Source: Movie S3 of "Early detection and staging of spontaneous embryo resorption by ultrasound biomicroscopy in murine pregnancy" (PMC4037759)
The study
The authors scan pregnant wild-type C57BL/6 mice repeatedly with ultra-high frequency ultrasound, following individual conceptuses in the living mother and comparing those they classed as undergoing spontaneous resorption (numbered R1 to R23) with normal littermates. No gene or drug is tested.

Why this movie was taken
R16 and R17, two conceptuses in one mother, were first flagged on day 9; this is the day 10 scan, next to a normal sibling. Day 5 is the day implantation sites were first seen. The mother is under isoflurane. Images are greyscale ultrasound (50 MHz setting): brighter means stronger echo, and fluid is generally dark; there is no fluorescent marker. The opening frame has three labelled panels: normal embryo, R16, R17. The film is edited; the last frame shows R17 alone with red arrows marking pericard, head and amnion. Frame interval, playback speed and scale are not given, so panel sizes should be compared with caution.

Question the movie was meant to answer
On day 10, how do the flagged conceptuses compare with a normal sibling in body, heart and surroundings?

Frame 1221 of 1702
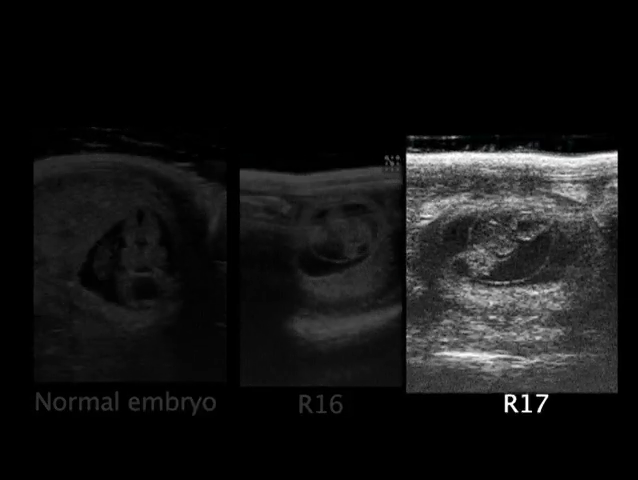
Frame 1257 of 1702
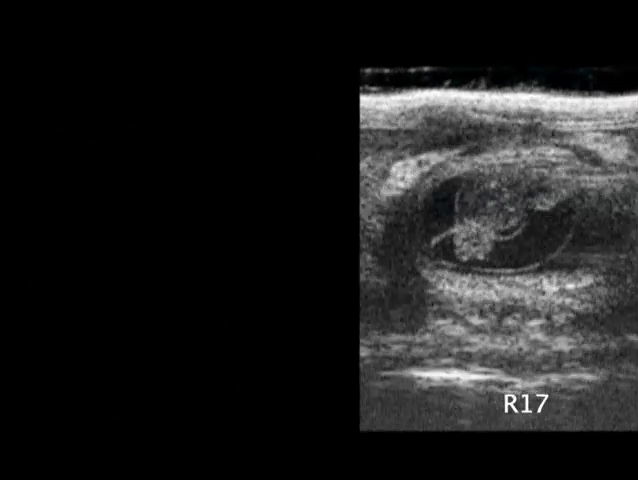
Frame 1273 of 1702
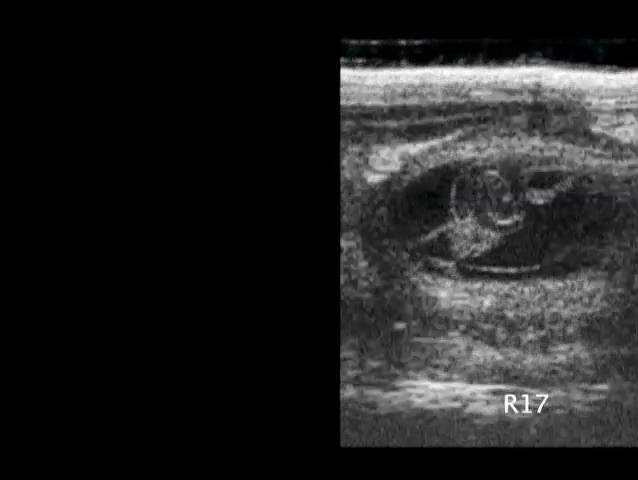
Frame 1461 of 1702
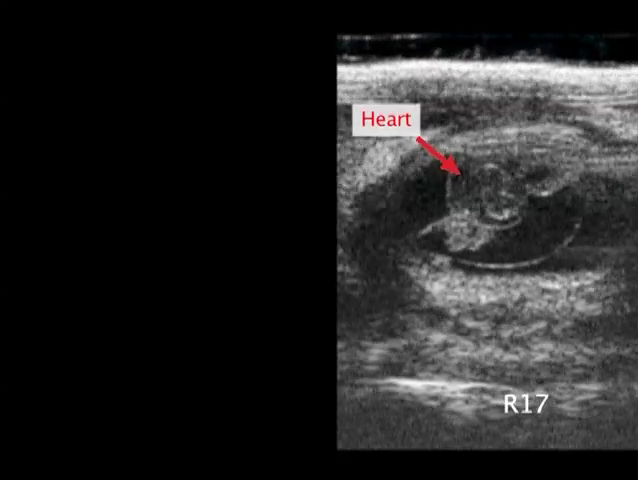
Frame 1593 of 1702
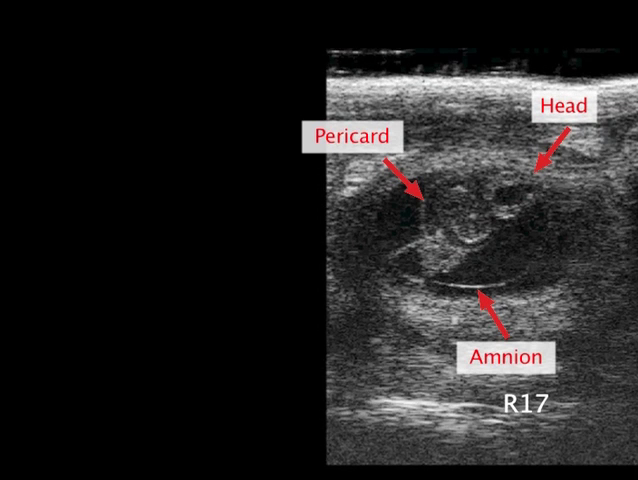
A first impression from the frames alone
R17 has a pericardial chamber out of proportion to its head before the reported day 11 death. Seen: the authors' arrows place the heart and then the pericardium at a fine wall standing off a folded core, and in the labelled section this chamber is about one and a half times as wide as the head. The proportion sits inside one panel, so missing scale does not undermine it. Known: pericardial fluid often accumulates when embryonic circulation fails. Inference: R17 may already have an effusion on day 10 although the label only names the organ. Alternatives are a full cut through the heart beside a grazed head, or the naturally prominent heart of a younger embryo.

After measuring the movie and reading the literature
Fluid around the failing embryo's heart, already reported
The day before it was found dead, one failing mouse embryo (R17) had a thin-walled sac standing off its heart and wider than its head; the authors themselves call this fluid around the heart in the movie's own legend.

First, what could not be tested: there is no scaled volume, no normal embryo of the same stage, and no usable heart rate or flow for R17. Everything below concerns one embryo on one day.

R17 is one of two conceptuses in a single mother that the authors followed as they failed. The first reader saw, on day 10, a thin-walled chamber around its heart about one and a half times as wide as its head, and inferred that fluid might already be collecting, although the label names only the organ.

The observation holds. On the labelled still the chamber is about 67-70 pixels wide and the head 41-45, a ratio of 1.5-1.6; another clear frame gives about 1.4. More telling is a wall standing off the heart with a darker gap between. A profile test finds that gap in 5 of 10 distinct phases of the clip and in the labelled still; two phases are weak and three show none. A second cut through R17 shows wall, gap and heart in 3 of 3 frames, but the gap is only half as wide, about 10 pixels, and later frames show a fuller head. So the standing-off wall is not peculiar to one plane, while the exact proportion is. The gap is also brighter than the fluid outside the embryo. The clip's repetition is not replication: it is one 30-frame loop.

Two other failing embryos show the same sign, R15 on day 10 and R16 on day 11. On day 9, R17 is too small on screen to judge.

The best explanation is early pericardial effusion. My pixels alone would make this only likely; the authors' statement from the full live scan makes it strong. Developmental delay probably contributes to the proportion, since retarded embryos kept a normal-sized heart, large for the body, and a partly grazed head may add to it. Why fluid collected, and whether it hastened death, is untested here.

This is not new. The movie's own legend says R17 shows growth retardation, pericardial effusion and a reduced heartbeat. Figure 1 lists R17 on day 10 under pericardial effusion and on day 11 under ceasing heartbeat. The later histology paper on the same animals preserved only placental parts of R17, so the fluid has no tissue confirmation.

What remains beyond the paper is a single uncontrolled ratio, of little weight. The first reader's cautious inference agrees with what the authors had already stated.

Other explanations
1. Naturally prominent heart of a younger embryo: about 0.4 as a contributor to the ratio, 0.09 as the whole explanation. For: retarded embryos were about a day behind, with a normal-sized, proportionally bigger heart; the gap is narrow in the second cut. Against: does not account for the wide gap in the main section or the authors' reading. Decisive test (stage-matched normals) cannot be run here.
2. Full heart cut beside a grazed head: about 0.4 as a contributor to the exact ratio, 0.02 as the whole. For: frames 1555-1558 show more head. Against: the gap is internal to the chamber and appears in a second cut.
3. Amnion or yolk sac mistaken for pericardium: below 0.02. The amnion is a separate, labelled line.
4. Looping, compression or display artefact: below 0.01. The loop inflates repetition but does not create the wall.

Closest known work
PMC4037759 (source; opened): same embryo, same day, same finding, effusion in R17 on day 10 before death on day 11. Left over: only the unreported chamber-to-head ratio from two frames, which is not a new result.
PMC6953269 (histology of the same 23 resorptions; opened by keyword): R16 collected on day 11 as an 'empty cup'; only placental parts of R17 preserved, so no histological check of its pericardium.
Other search hits were seen as openings only; none was closer.

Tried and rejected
Treating successive R17 cycles as repeats: rejected, one 30-frame loop. Calling the gap present throughout the clip: rejected, it passes in 5 of 10 phases. Heart rate: not attempted, since playback speed is unknown, every third frame is kept and the plane jumps. Size against the normal panel: not attempted, scale unknown. Day 9 in S2 as a baseline: too small to resolve.

